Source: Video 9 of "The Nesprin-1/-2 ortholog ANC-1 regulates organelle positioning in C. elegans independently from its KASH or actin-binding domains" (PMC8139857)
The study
The authors use mutants and live imaging of hyp7, the large multinucleate hypodermal syncytium of the worm, to ask what ANC-1, an ortholog of Nesprin-1/2, does in the positioning of nuclei and other organelles.

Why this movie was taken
To look at the microtubule network in a live young adult carrying the anc-1 null allele (e1873 in the text; printed as e1783 in the caption). A separate movie shows wild type. Cyan is GFP::MAPH-1.1, an endogenously expressed microtubule-binding protein that marks microtubules; magenta is EMR-1::mCherry, which marks nuclear envelopes. Other magenta or pale spots are not identified by the paper. Single panel, spinning disc confocal. The caption gives one image every 0.845 s for 40 s; the printed clock runs from 0 to 41.482 s. The file holds many repeated frames, so use the clock. Scale bar 10 µm.

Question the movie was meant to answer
What do the microtubules and the nuclei in hyp7 look like in this mutant, and what, if anything, changes over time?

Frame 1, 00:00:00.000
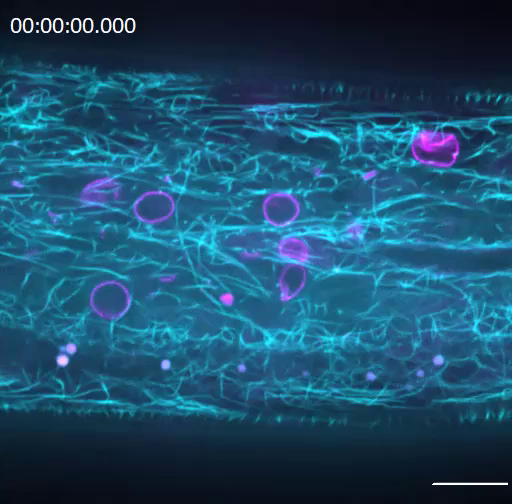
Hyp7 is a single giant epidermal cell wrapping most of the worm, with more than a hundred nuclei sharing one cytoplasm. That cytoplasm has to hold its contents in place while the body bends. In the long-standing model, ANC-1 helps by linking the nuclear envelope, through its KASH domain and SUN proteins, to actin. This animal lacks ANC-1, so the movie asks whether the microtubule network still forms and stays put, and whether nuclei stay put with it.

The mutant clearly still builds a dense network: MAPH-1.1 marks long bundles running roughly along the body, with curled, crossing filaments between them. The short, evenly spaced stubs at the body margins are probably circumferential microtubules seen nearly end-on, as described in other work on worm epidermis. EMR-1 outlines several smooth, round nuclei about 5 µm across, but two others lie touching, one of them tapered to a point, and another is deeply indented, with filaments running up to its dent. Pressing by bundles or neighbouring nuclei could produce such shapes, though some of these nuclei may belong to cells other than hyp7. The uneven spacing fits poor anchorage, but one frame cannot show movement. The round, pale bodies remain unidentified.

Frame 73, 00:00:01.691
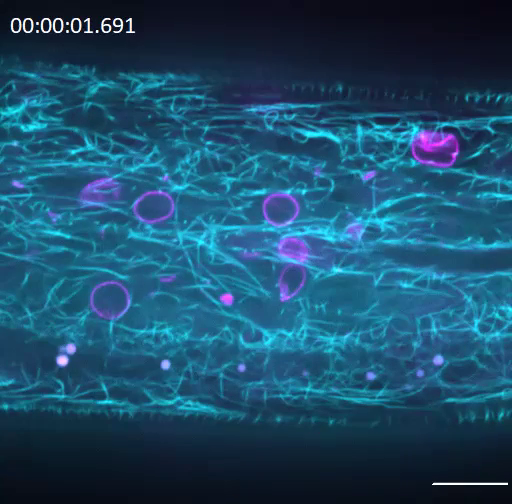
Over these 1.7 seconds the mutant hypodermis holds nearly still. The round nuclei, the touching pair and the indented nucleus shift by less than 0.1 µm, and the main lengthwise microtubule bundles can be matched one to one. Losing ANC-1 therefore does not leave these nuclei drifting freely in this brief, quiet stretch. Crowding by cytoplasm and filaments may be enough to hold them when no force acts, so this does not test how well they resist bending of the body.

The clearest change is in one curved microtubule, or thin bundle, beside the round nucleus next to the touching pair. It began as a short hook above a lengthwise bundle and now sweeps round into an open loop roughly 3 µm across. Growing ends in resting adult epidermis advance at about 0.26 µm per second (PMC7043892), or under half a micrometre here, so growth alone cannot have made the new arc. The filament probably slid or buckled, or part of it swung into the optical section. The EMR-1 patch inside the tapered nucleus's point is unchanged.

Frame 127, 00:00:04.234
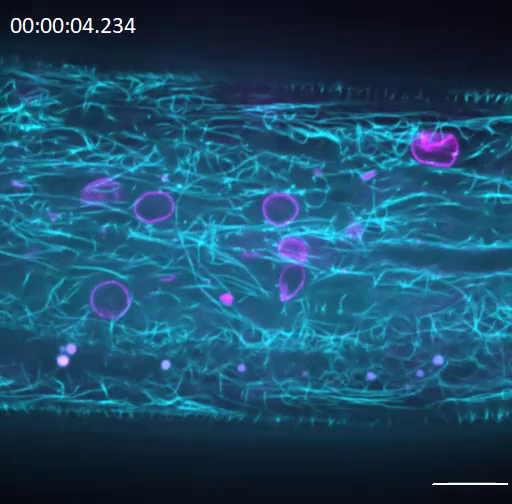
The mutant hypodermis stays quiet for another 2.5 seconds, and its nuclei remain in place. The round and oval nuclei shift by less than 0.1 µm, the touching pair stays together and the indented nucleus keeps its dent. The long microtubule bundles also hold their courses, so at rest neither bundles nor nuclei are visibly streaming without ANC-1. The persistent dent suggests a lasting shape rather than a brief push, but does not show whether microtubules cause it.

The open microtubule loop beside the round nucleus persists and becomes a little smaller, so it lasts for seconds rather than being a single-image flicker. Its curvature probably needs some force along it, from motors or from obstruction, because a free microtubule this short would lie nearly straight. The EMR-1 patch in the tapered nucleus's point and the thin microtubule running beside the oval nucleus both look the same as before, which argues against a general change in depth during this interval.

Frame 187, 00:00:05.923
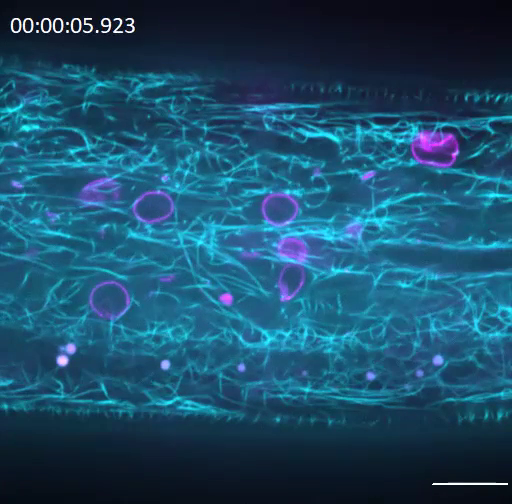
The mutant hypodermis remains at rest for another 1.7 seconds. Its main microtubule bundles keep their courses. The round and oval nuclei shift together along the body by only about 0.1 µm or less, and several pale bodies move the same way by a similar amount. A shift shared so widely fits a slight stretch or turn of the body better than nuclei slipping through the cytoplasm. Loss of ANC-1 still produces no visible drift, but with almost no bending, anchorage has hardly been tested.

A slender U-shaped microtubule that hung from the tangle beside the indented nucleus is shorter and less complete than before. It may be drawing up into the tangle, shrinking at an end, or leaving the optical section. The indented nucleus next to it does not move. The loop beside the round nucleus persists, and the EMR-1 patch in the tapered nucleus's point is unchanged, so the depth in focus has probably not altered much.

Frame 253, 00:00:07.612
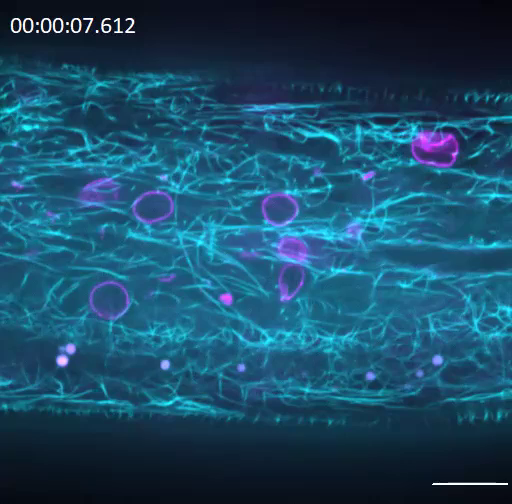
The mutant hypodermis stays at rest for another 1.7 seconds, and no nucleus shifts measurably. The round and oval nuclei, the touching pair and the indented nucleus keep both place and shape, and the main lengthwise microtubule bundles keep their courses. The small shared shift of the round and oval nuclei seen earlier has not grown into a drift, which fits slight body movement better than nuclei slipping steadily through the cytoplasm.

The finest microtubules still vary. The U-shaped filament beside the indented nucleus can no longer be seen, and beyond the tapered nucleus's tip a comb of short filaments has become fainter and less regular. At about 0.26 µm per second, the growth rate measured in resting adult epidermis (PMC7043892), end growth could account for only small parts of such changes, so bending, sliding or a local change in depth is more likely. The network's overall layout is stable at rest without ANC-1, though its resistance to bending remains untested.

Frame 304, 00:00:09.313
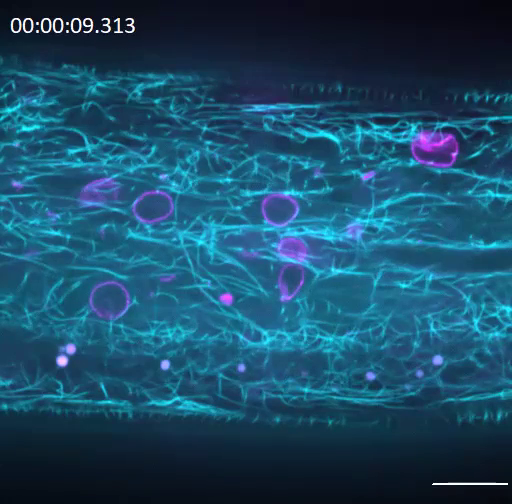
The mutant's nuclei and main microtubule bundles stay in place for another 1.7 seconds, but the curled microtubule, or thin bundle, beside the round nucleus next to the touching pair has changed. It had arched into an open loop roughly 3 µm across. Partway through, only a shallower, fainter arc close to the lengthwise bundle remains, and by the end the lower arc is no longer visible, with short, straighter filaments along the nucleus's edge and beyond it. The upper arm of the hook persists. Shrinkage alone is an unlikely cause, because microtubules typically lose well under a micrometre in this time and the arc was several micrometres long. It may have sprung straight, as a buckled microtubule can when the force bending it is released, or been slid aside by motors. It may also have tilted out of focus, although the tapered nucleus beside it looks unchanged.

The round nucleus beside the lost loop did not shift or change shape, so this rearrangement did not visibly pull on it. Without ANC-1, individual filaments probably move while the larger layout holds at rest.

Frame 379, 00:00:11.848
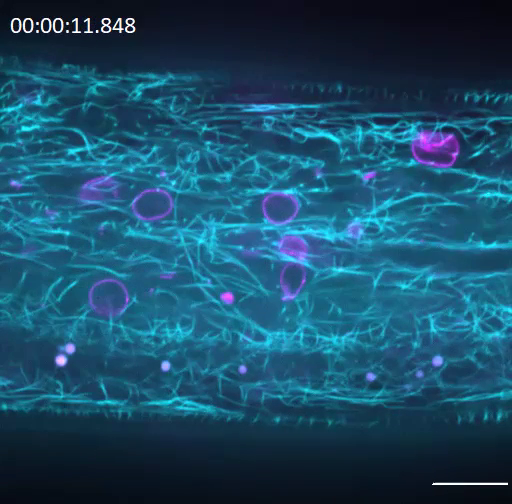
The mutant's nuclei remain in place over another 2.5 seconds, but the tissue shifts slightly. The oval nucleus and the round nucleus nearest the pale bodies move about 0.3 to 0.4 µm away from that body margin, while several pale bodies move about 0.1 to 0.2 µm toward it. The indented nucleus hardly moves. Microtubules around the shifting nuclei move the same way, by roughly 0.1 to 0.2 µm, so filaments and nuclei are carried together for the most part. This graded pattern fits a small stretch, swelling or roll of the body better than one nucleus sliding freely, though slight slippage cannot be excluded.

The round nucleus near the pale bodies now shows more EMR-1 in its lower part, probably because the optical section grazes its curved envelope there rather than because lamina-associated protein has moved inward. Curled microtubules above the oval nucleus also look clearer, and the tapered nucleus's tip looks blunter. A local change in depth could explain all three, while the long bundles still keep their courses without ANC-1.

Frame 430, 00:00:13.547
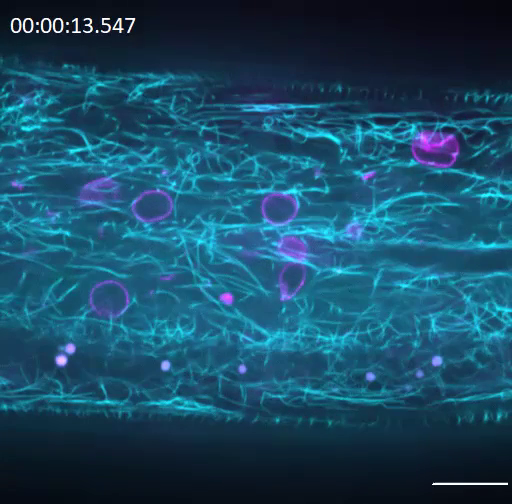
The mutant hypodermis partly undoes the small shift of the previous interval, as expected if a slightly stretched or rolled body is relaxing back. The oval nucleus and the round nucleus near the pale bodies return about 0.2 µm toward that margin. The EMR-1 haze in the round nucleus's lower part thins only slightly, and the curls above the oval nucleus become harder to follow. This reversal weakens the case for slippage, because nuclei sliding loose would not be expected to retrace their path.

The tapered nucleus follows the same recoil. Its blunter tip narrows again and moves back by about 0.3 µm, close to where it lay before the tissue shifted, while its upper end stays against its neighbour. The brief change in its outline was therefore probably a different cut through a sloping envelope, or slight strain, rather than a lasting bend. The nearby bundles and the indented nucleus hold their places, so the layout still persists at rest without ANC-1.

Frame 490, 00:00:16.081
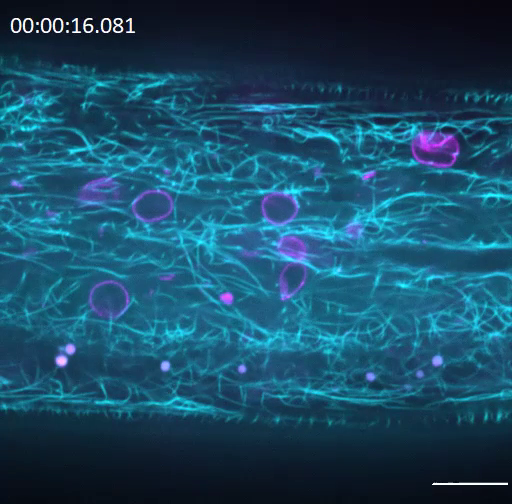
The mutant hypodermis stays at rest for another 2.5 seconds, with no new shift of its nuclei. The oval and round nuclei and the pale bodies move by about 0.1 µm or less, so the earlier stretch or roll has settled rather than grown into drift. The tapered nucleus keeps its point and the EMR-1 patch inside it, which supports the view that its outline was only briefly altered by the tissue shift. The indented nucleus also keeps its broad dent and the small notch at one side.

Microtubule curls above the oval nucleus and among the filaments beyond the tapered nucleus look clearer, and the EMR-1 haze in the round nucleus near the pale bodies has thinned further. A small depth change as the tissue settles fits both, though local bending is possible. The long bundles keep their courses: without ANC-1, the resting layout persists, but these frames still do not test it under bending.

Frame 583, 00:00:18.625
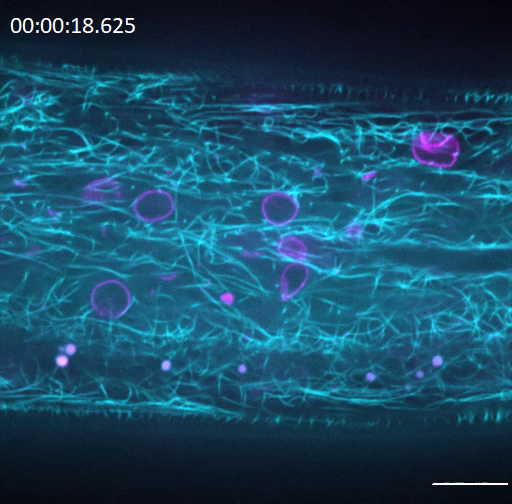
The mutant hypodermis makes another small, uneven shift, this time mainly along the body. The hazy EMR-1 patch beside the oval nucleus, probably a nucleus grazed near its surface, moves about 0.25 µm toward the touching pair. The oval nucleus and the round nucleus near the pale bodies move the same way by about 0.15 to 0.2 µm, while the upper nucleus of the pair, the indented nucleus and most pale bodies move about 0.1 µm or less. This falling-off with distance fits slight local compression of the body better than independent nuclear drift, although slippage between layers cannot be excluded.

The thin microtubule beside the oval nucleus keeps close to its edge, so the two move together, by crowding or by attachment. The tapered nucleus is the exception: its broad upper part shifts about 0.2 µm along the body while its tip and its neighbour stay put, so it is probably tilting or being bent. The main lengthwise bundles keep their layout. Without ANC-1, most nuclei and filaments still hold their arrangement under this very small strain, which is much weaker than normal bending.

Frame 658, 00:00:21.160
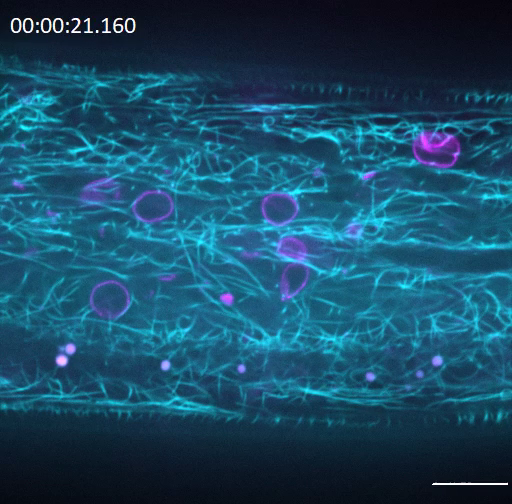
The mutant hypodermis carries the slight compression a little further, to a peak near 19.5 seconds, and then relaxes back. From that peak the grazed nucleus beside the oval one moves about 0.2 µm away from the touching pair, and the oval nucleus and the round one near the pale bodies return by roughly 0.1 to 0.2 µm. Microtubules around them go out and back with them. The upper nucleus of the pair, the indented nucleus and most pale bodies barely move. Because the same graded shift has run in reverse, small elastic strain of the body explains it better than nuclei slipping loose. Without ANC-1, these nuclei still return close to their starting places after so weak a strain.

The thin microtubule beside the oval nucleus stays close to its edge, and the main bundles keep their courses. The tapered nucleus does not recoil with them: its upper part keeps its displaced position, and the EMR-1 patch in its point begins to thin. The small microtubule ring near the opposite margin now looks more like an open curl, through either bending or a new optical section.

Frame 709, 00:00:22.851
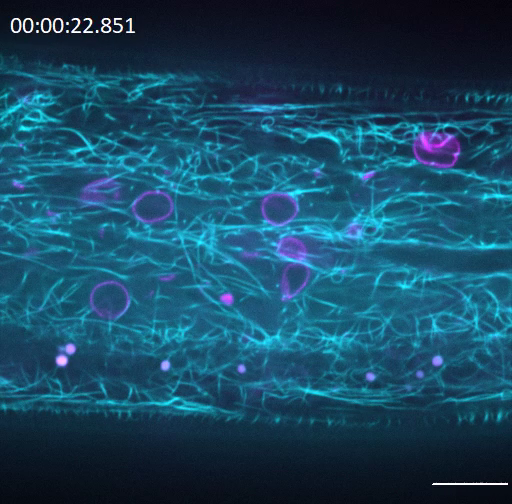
The mutant hypodermis is at rest again. The oval and round nuclei, the touching pair and the indented nucleus move by about 0.1 µm or less, so the elastic recoil has ended without carrying them past their earlier places. The main lengthwise bundles also hold their courses without ANC-1.

Fine filaments still rearrange. Beside the round nucleus next to the touching pair, where a loop was lost earlier, a filament ended in a hook about 2 to 3 µm tall. The hook's upright arm is now hard to find, while the straighter part reaching the nucleus remains. The filament has probably unbent or swung out of focus, since typical shrinkage would remove less in 1.7 seconds. Its nucleus does not respond.

A small microtubule ring has appeared beside the tapered nucleus, where none was visible before, and the ring beside the small EMR-1-channel body beyond the touching pair stays clear. New ring and lost arm could be real bending, or filaments entering and leaving the optical section. The tapered nucleus keeps its shifted outline and its thinned EMR-1 patch.

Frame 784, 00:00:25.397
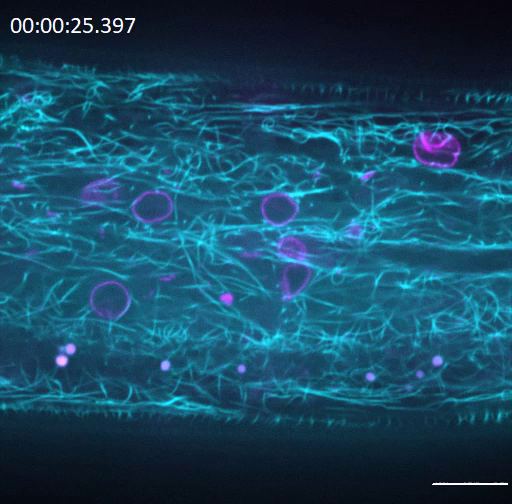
The mutant's nuclei stay put for another 2.5 seconds while fine microtubules beside them rearrange. The round and oval nuclei, the indented nucleus and the pale bodies move by about 0.1 µm or less, and the main lengthwise bundles keep their courses, so without ANC-1 the resting layout shows no drift.

The clearest change is in a microtubule ring about 2 to 3 µm across, beside the small unidentified EMR-1-channel body beyond the touching pair. The ring is no longer distinct, while the straighter filaments converging there remain. It may have sprung open or been slid apart by motors, but it could also have tilted out of the optical section. A smaller ring nearer the tapered nucleus persists, so the loss is local.

The tapered nucleus continues to change slowly in one direction. Its upper part now lies about 0.3 to 0.4 µm along the body from its place at 16 seconds, its EMR-1 patch has thinned further, and its neighbour and the bundles above have not moved with it. Slow bending or rolling of this one nucleus fits better than a change of depth affecting the whole tissue.

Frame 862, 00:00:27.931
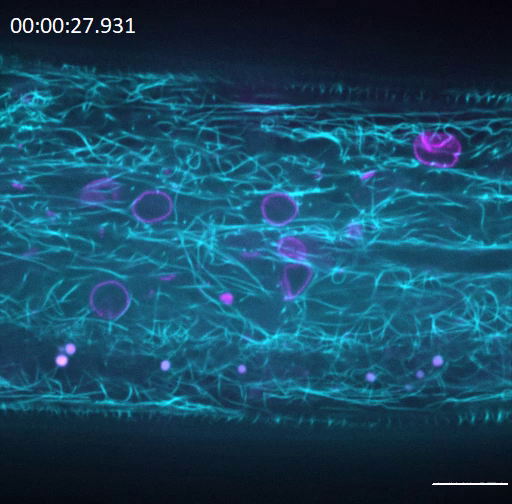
The mutant's round, oval and indented nuclei stay in place for another 2.5 seconds, moving by about 0.1 µm or less, and its main lengthwise bundles keep their courses. Without ANC-1, the resting layout still shows no drift.

Curled microtubules change. The small ring beside the tapered nucleus is a clear loop nearly 2 µm across, and arcs beyond it and curls above the oval nucleus are also easier to follow. A microtubule could buckle into a tighter loop if motors push along it or its growing end meets resistance. However, curls sharpening in several separate places more probably reflect a small change in depth.

The tapered nucleus has gone further than such a depth change easily explains. Its sides look straighter and its outline more triangular, its EMR-1 patch is much reduced, and its upper part has shifted another 0.1 µm along the body while its upper end still touches its neighbour. Filaments now converge along its flank and below its tip. They could be pressing on it, but nothing here shows a push, and the nucleus could instead be rolling slowly.

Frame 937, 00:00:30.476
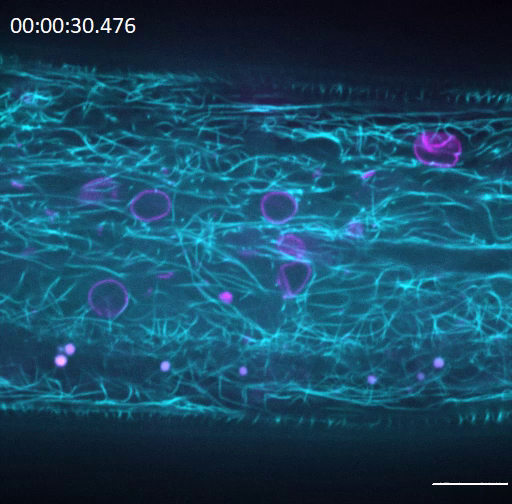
The mutant hypodermis makes another small, uneven shift, resembling the one seen near 12 seconds. The oval nucleus, both round nuclei and the upper nucleus of the pair move about 0.2 to 0.3 µm, mainly away from the margin beside the pale bodies, while several pale bodies move up to about 0.4 µm toward it. The indented nucleus barely moves. Microtubules around these nuclei move with them to within about 0.1 µm, so nuclei and network are carried together. A slight roll, swelling or stretch of the body probably recurs and changes the level in focus. Some slippage between layers remains possible.

The tapered nucleus now shows two EMR-1 lines on one side. The inner one is its former edge, and the outer one lies nearly a micrometre farther out, so its outline has broadened by a bulge, fold or sloping envelope. The microtubule loop beside it is fading, and the ring near the opposite margin has lost its outline. Their joint loss favours a depth change, though either could have sprung open. The main bundles persist.

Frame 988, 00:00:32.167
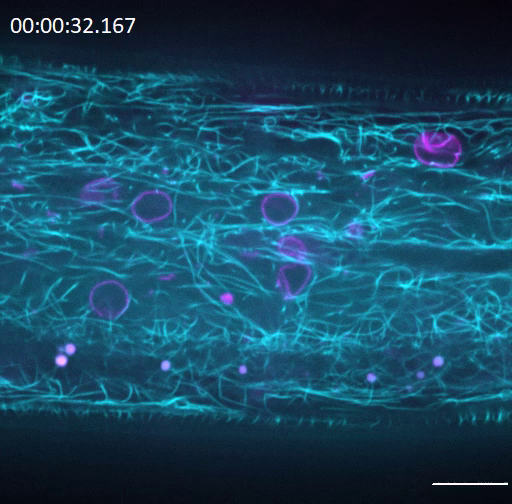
The mutant hypodermis relaxes back from the small roll or stretch of the previous interval. The oval nucleus, both round nuclei and the touching pair move about 0.2 µm back toward the margin beside the pale bodies, while several pale bodies move up to about 0.3 µm the other way. The indented nucleus stays put. This is the second time the opposed shift has reversed within seconds, so elastic recoil of the body explains it better than nuclei sliding loose. Without ANC-1, some restoring link or crowding still returns nuclei after so weak a strain.

The microtubule ring near the opposite margin is clear again, and EMR-1 haze thins in the lower part of the round nucleus near the pale bodies. The ring therefore probably left the optical section and came back, rather than springing open. The tapered nucleus keeps its second EMR-1 line, which fits a persistent fold or sloping envelope. The main bundles hold their courses.

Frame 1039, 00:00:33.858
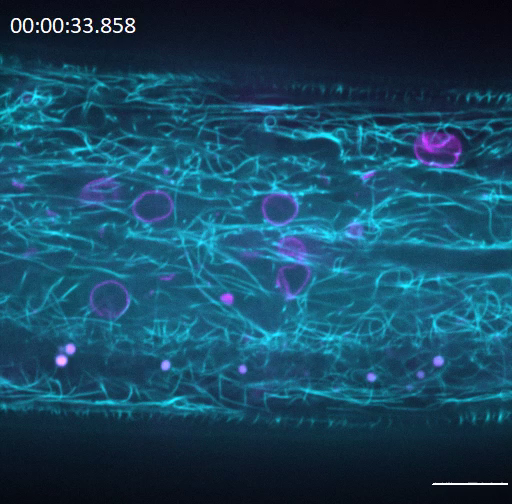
The mutant hypodermis has settled after its recoil, and over 1.7 seconds its nuclei again hold their places. The oval and round nuclei shift by only about 0.1 to 0.2 µm, while the touching pair, the indented nucleus and most pale bodies barely move. Without ANC-1, weak elastic strain again leaves no lasting displacement, though this says little about resistance to full bending.

Fine microtubules change more than nuclei. The ring near the opposite margin looks cleaner and more closed, and curls above the oval nucleus are easier to follow. Meanwhile, the bright short bundle beside the top of the round nucleus next to the touching pair is less distinct toward its far end. Bending or sliding could contribute, but such scattered gains and losses more probably reflect a slight depth change. The tapered nucleus keeps its inner EMR-1 line, supporting a persistent fold or sloping envelope, and the main bundles keep their courses.

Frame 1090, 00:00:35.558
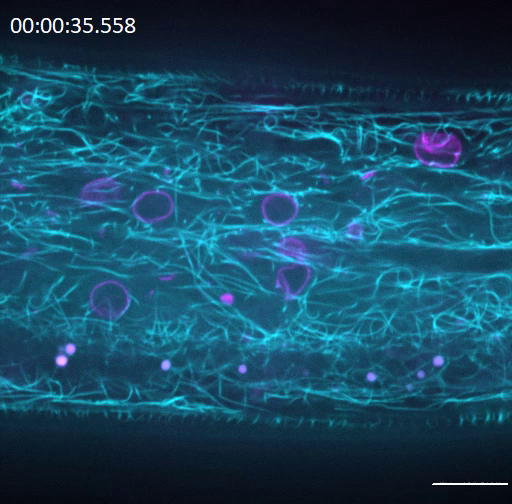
The mutant's nuclei keep their places for another 1.7 seconds, moving by about 0.1 µm or less, and its main lengthwise bundles hold their courses. The resting layout survives without ANC-1, again with almost no bending to test it.

Some fine microtubules lose their curved outlines. A small loop about 2 µm tall, at the top of the hanging filament on the indented nucleus's side of the body, gives way to flatter, nearly lengthwise strands, while the filament below stays put. A tiny curl beside the tapered nucleus also becomes hard to see. Bent filaments may have straightened or been slid by motors, but strands at a different depth could have replaced them in view.

The tapered nucleus does not point to a change of depth here: its triangular outline, its double EMR-1 line and its dark interior are all much as before. Filaments beyond its tip are easier to follow. They may press on or contact the envelope, but the nucleus does not visibly move with them.

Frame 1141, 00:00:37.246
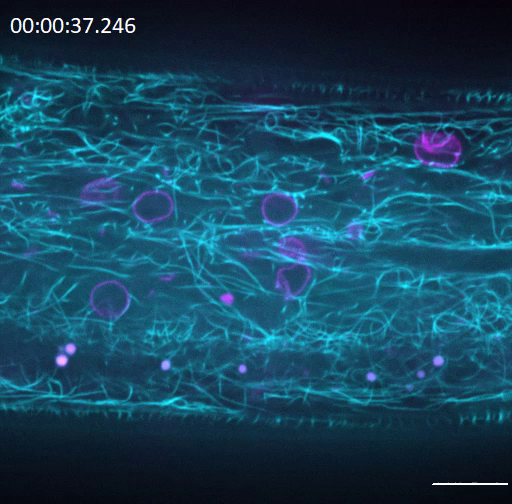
The mutant's nuclei and main lengthwise microtubule bundles stay in place for another 1.7 seconds, with nuclear shifts of about 0.1 µm or less, so the resting layout still shows no drift without ANC-1.

Curved microtubules change again. Beside the small EMR-1-channel body beyond the touching pair, where a ring was lost near 25 seconds, a ring about 2 µm across is now clearer, while the body itself looks hazier. The small loop atop the hanging filament also seems partly back. Both returns weaken the idea that those filaments sprang straight and favour their having left and re-entered the optical section, though re-bending is possible. Meanwhile, a rounded loop farther along the body from the tapered nucleus looks more open, perhaps through local bending or the same depth change.

The tapered nucleus keeps both EMR-1 lines on one side, seven seconds after the outer one came into view. So lasting a feature fits a fold or bulge of the envelope better than a passing flicker of focus.

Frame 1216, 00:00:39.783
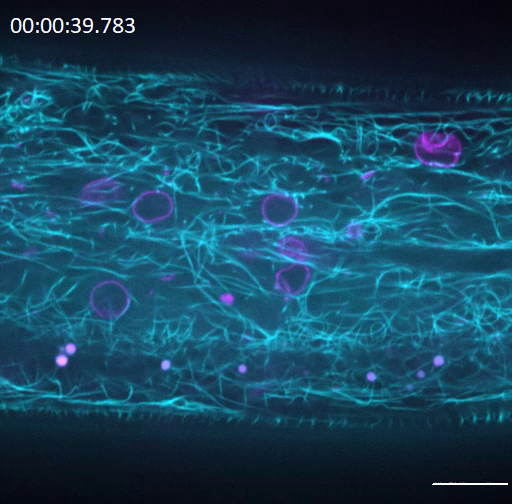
The mutant's round, oval and indented nuclei stay in place for another 2.5 seconds, moving by about 0.1 µm or less, and its main lengthwise bundles keep their courses. Over nearly 40 seconds the indented nucleus has crept about 0.2 µm along the body, but the microtubule stubs at the nearby body margins have moved the same way, so it has gone no farther than the body around it. Hyp7 can therefore keep this layout at rest without ANC-1, probably through crowding or other links. This does not show that nuclei would hold during normal bending.

The tapered nucleus is still changing. It now looks broad and rounded rather than pointed: the bulge on one side has opened into the main interior, and a small EMR-1 spot remains where its point used to reach. Branching filaments stand out right up to its shortened tip and may be pressing or holding it, although slow rolling would look similar. Curls beside the oval nucleus also form a clearer closed outline. The ring beside the small EMR-1-channel body persists, so at least some curved microtubules last for seconds.

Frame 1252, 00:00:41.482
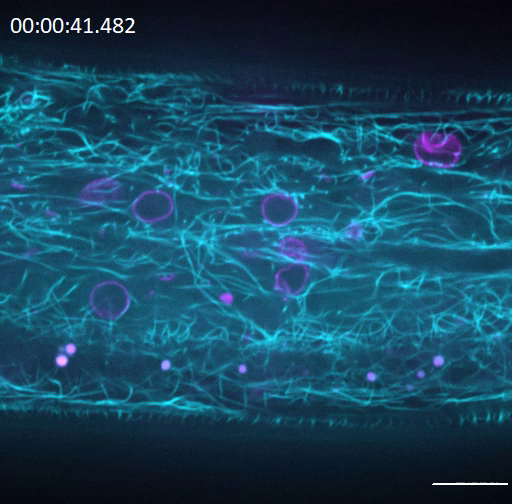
The mutant's round and oval nuclei and the indented nucleus end the movie with moves of about 0.1 µm or less, and its main lengthwise bundles keep their courses. The microtubule ring beside the small EMR-1-channel body is less crisp but still there, and the ring near the opposite margin stays clear, enclosing its own small EMR-1-channel body. Curved microtubules can thus keep their shape for many seconds. The curls above the oval nucleus lose their closed outline, by bending or by a small change in depth.

Beside the tapered nucleus, a filament running along its flank and under its tip into a branching cluster has become easier to follow. The nucleus keeps its broad, shortened outline and does not move along the filament, so nothing here shows a pull. Overall, without ANC-1, hyp7 builds a dense network and keeps its layout at rest for 41 seconds, with one nucleus slowly reshaping or rolling; its resistance to normal bending remains untested.

